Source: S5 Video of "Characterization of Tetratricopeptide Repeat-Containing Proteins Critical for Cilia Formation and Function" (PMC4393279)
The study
The authors pick TTC genes whose expression rises while cultured mouse tracheal cells become multiciliated, knock them down in zebrafish embryos with antisense morpholinos, and examine the embryos and their cilia.

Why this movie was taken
It is one of a set of high-speed movies of cilia in the pronephric duct, one per knockdown plus a control. This one is a typical embryo injected with ttc36 morpholino (4 ng), filmed live at 60 h post fertilization. The embryo was treated with PTU to block pigment and with BDM, then embedded in agarose. Single panel, transmitted light in greyscale with a 63x oil objective; no fluorescent marker. Anterior is to the left. The red line was added by the authors to mark where a kymograph was made. Captured at 200 frames per second (5 ms per frame), replayed at 30; the printed clock runs from 0 to 1050 ms. Scale bar 5 µm.

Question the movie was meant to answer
Do cilia in the pronephric duct move in a ttc36 morphant and, if so, in what pattern and how fast?

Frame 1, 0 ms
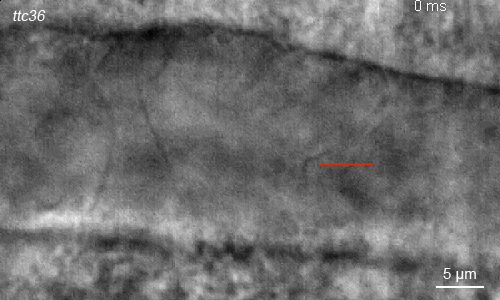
This is the pronephric duct, the larval kidney's drainage tube, lined by epithelial cells whose motile cilia project into the lumen. In normal embryos, cells with one cilium are usually described as interspersed with multiciliated cells that carry bundles, although single cilia on the principal cells of the proximal straight tubule are disputed [PMC11545745, PMC7112233]; ciliary beating propels fluid toward the cloaca. In each motile cilium, dynein arms slide neighbouring microtubule doublets, and the anchored, regulated axoneme converts that sliding into travelling bends. Weak or disordered beating commonly lets fluid accumulate, dilating the tubule. TTC proteins carry repeats that bind other proteins, and several relatives act in intraflagellar transport or ciliary assembly. The test here is whether reducing Ttc36 changes beating; BDM, used to quiet muscle, makes it less likely that motion comes from body twitching.

At time zero the ttc36 morphant still has cilia: thin, gently curved filaments cross the lumen toward the anterior, one traceable for roughly 12 µm, so knockdown has not abolished ciliary outgrowth. A short dark shaft lies against the lower wall at the anterior end, probably another cilium, and a faint hooked one lies beside the kymograph line. The dark borders, probably the duct walls, stand about 20–23 µm apart, which looks wide and could mean distension. The filaments appear sparse and separate, but cilia out of focus or blurred by motion could be missed. A single frame cannot distinguish a bend caught mid-beat from an immotile, curved cilium.

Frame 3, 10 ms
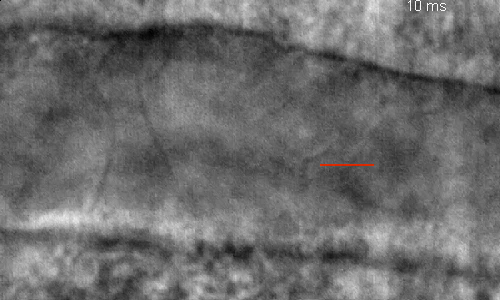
One cilium in the ttc36 morphant is probably beating. The shaft that lay against the anterior lower wall at 0 ms lifts into the lumen by about 1.5 µm over these 10 ms, and at 10 ms a sharp bend separates a long limb pointing toward the tail from a short limb leading back to the wall. Such a quick change of shape in a thin shaft is best explained by dynein sliding the doublets and throwing a bend; the duct walls hold still, so body movement does not explain it.

The two long cilia and the hooked one behave quite differently. They keep their curves and positions to within about 0.1 µm. In normal zebrafish, pronephric cilia beat at roughly 20–40 Hz, so 10 ms would cover about a fifth to two-fifths of a cycle and should usually shift a bend visibly. Dynein-driven bending may be absent or weak in these, but the interval is too short to rule out a pause or a turning point in a slower beat.

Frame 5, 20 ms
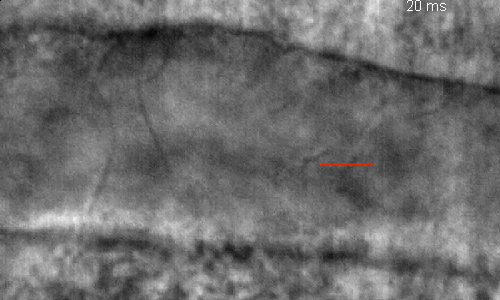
The beating cilium near the anterior lower wall sends its bend onward. Between 10 and 20 ms the sharp corner travels about 3 µm, into the lumen and toward the head, leaving behind it a straight oblique limb that runs back to the wall. If the cilium is rooted at that wall, as the limb suggests, the bend is moving from base toward tip, the direction expected when dynein activity switches progressively along the axoneme. The shaft's disappearance from the wall is therefore part of a stroke, not simply a cilium dropping out of focus.

The long anterior cilia still do nothing comparable. The most anterior one shifts by less than 0.1 µm and its neighbour holds its curve, as does the hooked cilium. At the normal 20–40 Hz, 20 ms would span about 40–80% of a cycle, so a turning point in a normal beat is now a weaker explanation for their stillness. Beating and nearly still cilia thus seem to stand a few micrometres apart in the same duct.

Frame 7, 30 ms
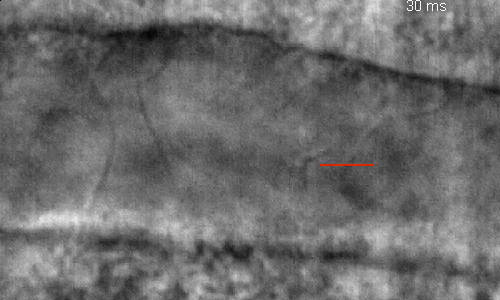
The beating cilium begins to recover. Between 20 and 30 ms its limb nearest the lower wall swings about 1.5 µm toward the tail while the earlier bend reaches its most headward position and fades from view, probably as the outer shaft straightens or tilts out of the focal plane. The basal part of the axoneme is thus already reversing while the previous bend is still in the outer part, which is how a cilium sustains a continuous beat.

The most anterior long cilium, its neighbour and the hooked cilium stay within about 0.1 µm of where they were, with no travelling bend. At the normal 20–40 Hz, 30 ms spans 0.6–1.2 cycles, and frames every 5 ms would catch bends of the size seen in the beating cilium. These shafts are probably not beating in this plane; motion toward the viewer, or a much slower beat, remains possible.

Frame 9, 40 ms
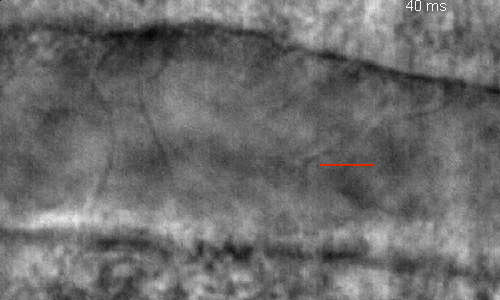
The beating cilium completes its cycle. Its shaft is back against the anterior lower wall at 35 ms and stretches along the wall toward the tail by 40 ms, nearly the shape it had at 0 ms. One turn of the sequence, lift from the wall, headward travel of the bend, then tailward return of the base, therefore takes about 38 ms, or roughly 26 Hz, within the range usually given for normal zebrafish cilia. Ttc36 knockdown has not stopped dynein-driven bending in this axoneme, although how much Ttc36 remains is unknown.

The two long cilia have meanwhile moved by no more than about 0.1 µm, and the hooked cilium holds its shape. At 20–40 Hz, 40 ms spans 0.8–1.6 cycles, yet none of them completes a stroke. They are probably immotile, or beat weakly or mainly along the viewing axis. The contrast between neighbours argues that the preparation itself has not arrested ciliary motility throughout the duct.

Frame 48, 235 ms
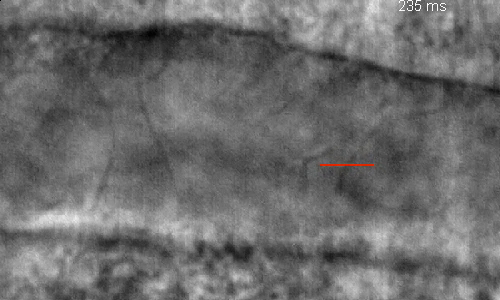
The anterior cilium in the ttc36 morphant keeps beating: its shaft comes back to the lower wall at about 75, 115, 150, 190 and 230 ms, five more cycles at close to 26 Hz. Each time the shaft then lifts off, a sharp corner moves toward the head, and the base swings back toward the tail, as between 190 and 235 ms. A repeatable sequence of shapes points to an internally driven beat, because fluid rocking or focus drift would not pass a bend along the shaft in the same order each time.

The long anterior cilia make no stroke. After six cycles of their neighbour both lie within about 0.1 µm of their starting curves, which makes a brief pause or one slow stroke unlikely. They also do not sway in time with the beating cilium, so fluid stirred by it moves them very little. A filament that crosses the authors' kymograph line wanders irregularly by a few tenths of a micrometre without beating. The duct width is unchanged.

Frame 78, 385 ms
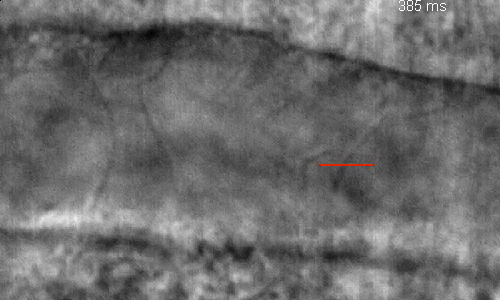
The anterior cilium in the ttc36 morphant beats on without a pause, returning to the lower wall at about 265, 305, 345 and 385 ms, four cycles near 26 Hz. Between returns it does not vanish: its bend can be followed off the wall and toward the head, as at 350–365 ms, before the base swings back. Such regularity favours steady dynein-driven bending over drifting focus.

Elsewhere a slower movement appears. The thin filament crossing the authors' kymograph line steps about 0.4 µm toward the head around 370–385 ms, with no reversal at beat frequency. This is probably passive displacement of a cilium by fluid or by debris touching it, although a weak, irregular active bend cannot be excluded. The long anterior cilia hold their courses to within about 0.1 µm, and the hooked cilium stays in place. The duct's width is unchanged, so no further distension is visible over this short interval.

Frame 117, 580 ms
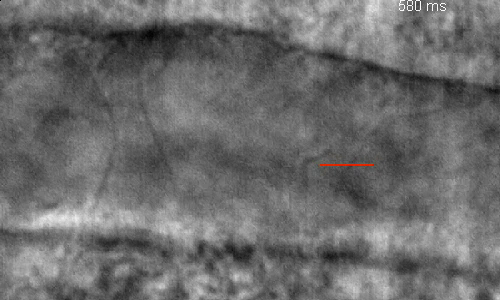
The anterior cilium in the ttc36 morphant keeps a steady beat, reaching the lower wall at about 425, 460, 495, 540 and 575 ms. Between 540 and 580 ms a single cycle again passes through all its stages: lift from the wall, a corner travelling toward the head, then return of the base. Because one passage through these shapes fills each 38–39 ms, the rate is near 26 Hz. A beating heart would pulse about tenfold more slowly, and BDM suppresses it, so it is an unlikely driver.

The structures at the authors' kymograph line move slowly and irregularly. The dark material at the filament's lower end bulges about 1 µm toward the head by 400 ms, stays there for roughly 150 ms and returns near 550 ms, while the filament itself drifts back by about half a micrometre. That is far too slow for the neighbouring beat and is probably a passive displacement. The long anterior cilia stay within about 0.1 µm of their courses. Partial knockdown could spare motility, so this does not show that Ttc36 is dispensable for it.

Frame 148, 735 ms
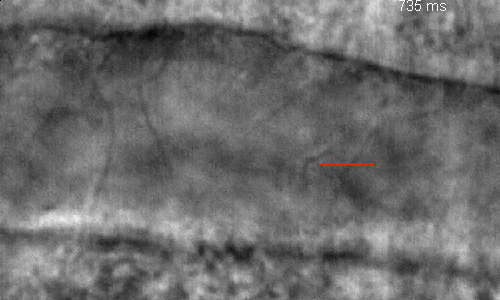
The anterior axoneme in the ttc36 morphant is still beating in steady rhythm, with no sign of slowing or pausing. It is back at the lower wall at about 615, 655, 695 and 735 ms, four more cycles near 26 Hz. Holding that timing suggests a stable cycle of dynein activation and inactivation rather than sporadic twitching, and also that the cell keeps the axoneme supplied with ATP.

The lower half of the most anterior long cilium drifts toward the head by about 0.1 µm between roughly 680 and 735 ms while its upper end stays put. The shaft is therefore flexible and at least partly free in the lumen, which favours a cilium over a cell border, yet no bend travels along it and it does not sway at the beat frequency of its neighbour. It looks immotile or nearly so in this plane. The filament crossing the authors' line also fails to beat. Duct width is unchanged; fluid transport itself remains untested here.

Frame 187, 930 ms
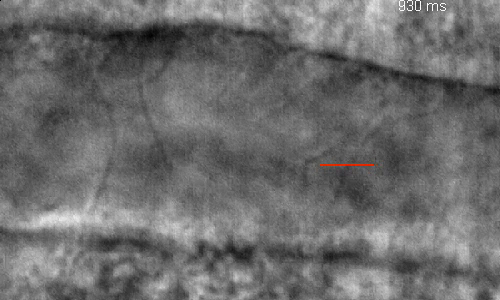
The anterior cilium in the ttc36 morphant keeps its dynein-driven rhythm, touching the lower wall at about 770, 810, 850, 885 and 925 ms, still near 26 Hz. In zebrafish lacking the dynein-import factor Daw1, the few moving cilia of the early central canal beat erratically at about 7 Hz against 17 Hz in controls [PMC9270974], and sperm that lose their outer dynein arms beat more slowly [PMC10139691]. A regular 26 Hz beat therefore argues against a comparably severe loss in this axoneme, though those are other cell types, and frequency alone cannot exclude a defective waveform.

The lower half of the most anterior long cilium, displaced slightly toward the head at 735 ms, springs back by about 0.1 µm near 880–900 ms. That slow excursion without a travelling bend looks passive. The neighbouring long cilium and the hooked one keep their shapes. Weak bending or beating toward the viewer remain possible for them. The duct's width is unchanged.

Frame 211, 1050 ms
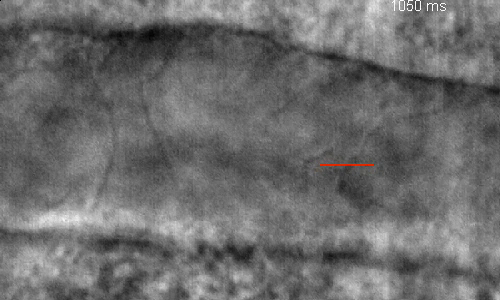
The anterior cilium in the ttc36 morphant beats to the end of the recording, returning to the lower wall at about 965, 1010 and 1045 ms. In this last cycle the shaft lies along the wall at 1010 ms, forms an angled bend in the lumen by 1020 ms, has its base back at the wall by 1040–1045 ms and at 1050 ms curves away from the wall toward the tail, starting the next stroke. Twenty-six full cycles fit between 35 and 1045 ms, at 38.8 ms each, or 26 Hz.

The long anterior cilia finish within about 0.1–0.15 µm of where they began, and neither they, the hooked cilium nor the filament crossing the authors' line shows the anterior cilium's rhythm. Knockdown therefore leaves cilia and regular, large-amplitude bending in at least one axoneme, beside several that appear immotile in this plane. Whether those beat toward the viewer, or lost motility because of the knockdown, remains unresolved, as do fluid transport and how much Ttc36 remains.

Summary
Epithelial cells lining the pronephric duct project motile cilia into the lumen. Dynein arms slide axonemal doublets to make bends that, in normal embryos, drive fluid toward the cloaca. This ttc36 morphant keeps cilia, including shafts spanning much of the lumen, and at least one beats vigorously. At the anterior lower wall, a shaft lifts off the wall, forms a sharp bend that travels about 5 µm into the lumen and toward the head in roughly 20 ms, then swings its base back toward the tail and returns to the wall. It does so 27 times from about 35 to 1045 ms, every 38.8 ms (26 Hz), with no pause or slowing. The ordered passage of a bend along the shaft favours dynein-driven beating over fluid rocking or focus drift.

The two long anterior cilia hold nearly the same curves throughout, drifting only by about 0.1–0.2 µm, and do not sway at 26 Hz. The hooked cilium does not beat either. The filament crossing the authors' line wanders irregularly by about half a micrometre, and the dark material at its lower end bulges about 1 µm headward between roughly 400 and 550 ms. The duct walls hold still and the duct's width stays constant.

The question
The movie answers this largely. Cilia do move: one beats regularly at 26 Hz, with a large in-plane stroke. Alternate cycles look alike and there is no component at 13 Hz, so 26 Hz is the full beat. In the study's control movie, bundled cilia beat at 35–38 Hz and pass waves along the wall, so this cilium is slower by roughly a quarter to a third. With one embryo each, and a bundle compared with what may be a single cilium, that difference cannot be assigned to the knockdown.

The pattern is mixed. The long anterior cilia, the hooked one and the filament under the authors' line show no beat in this plane. Their line therefore appears to sample a nearly still shaft, and a kymograph there alone would miss the beating neighbour. The movie does not test knockdown strength or fluid flow, so it cannot establish normal function.

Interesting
1. The beating cilium appears to reverse at its base while the previous bend is still in its outer shaft, and each cycle follows the same order. If it is rooted at the lower wall, the bend runs from base to tip. I am confident of the movement, less so of the root and of the outer shaft, which fades in part of each cycle. Labelled cilia and basal bodies imaged faster at several depths would test it.

2. Beating and nearly still cilia share one short stretch of duct. The still ones could be immotile, belong to another cell type, or beat toward the viewer. Mixtures can be normal elsewhere: about a fifth of cilia in the zebrafish left-right organiser are immotile [PMC8393663]. I am confident of the contrast, but not of its cause. Labelled axonemes with cell-type markers, in controls and mutants, would separate these.

3. The lumen looks wide, about 20–23 µm between its probable walls, although one cilium beats regularly. Sparse, uncoordinated cilia might not propel enough fluid: in e2f4;e2f5 double mutants, single cilia replace the bundles and the tubule dilates even though beat frequency stays similar to wild type [PMC7112233]. Obstruction downstream, or an indirect epithelial effect, could also distend it; Ttc36 is found in mouse proximal tubule [PMC3885652] and acts as a chaperone in liver [PMC6753076]. Confidence is low. Matched-site width measurements, bundle counts, dye clearance and mRNA rescue would test this.

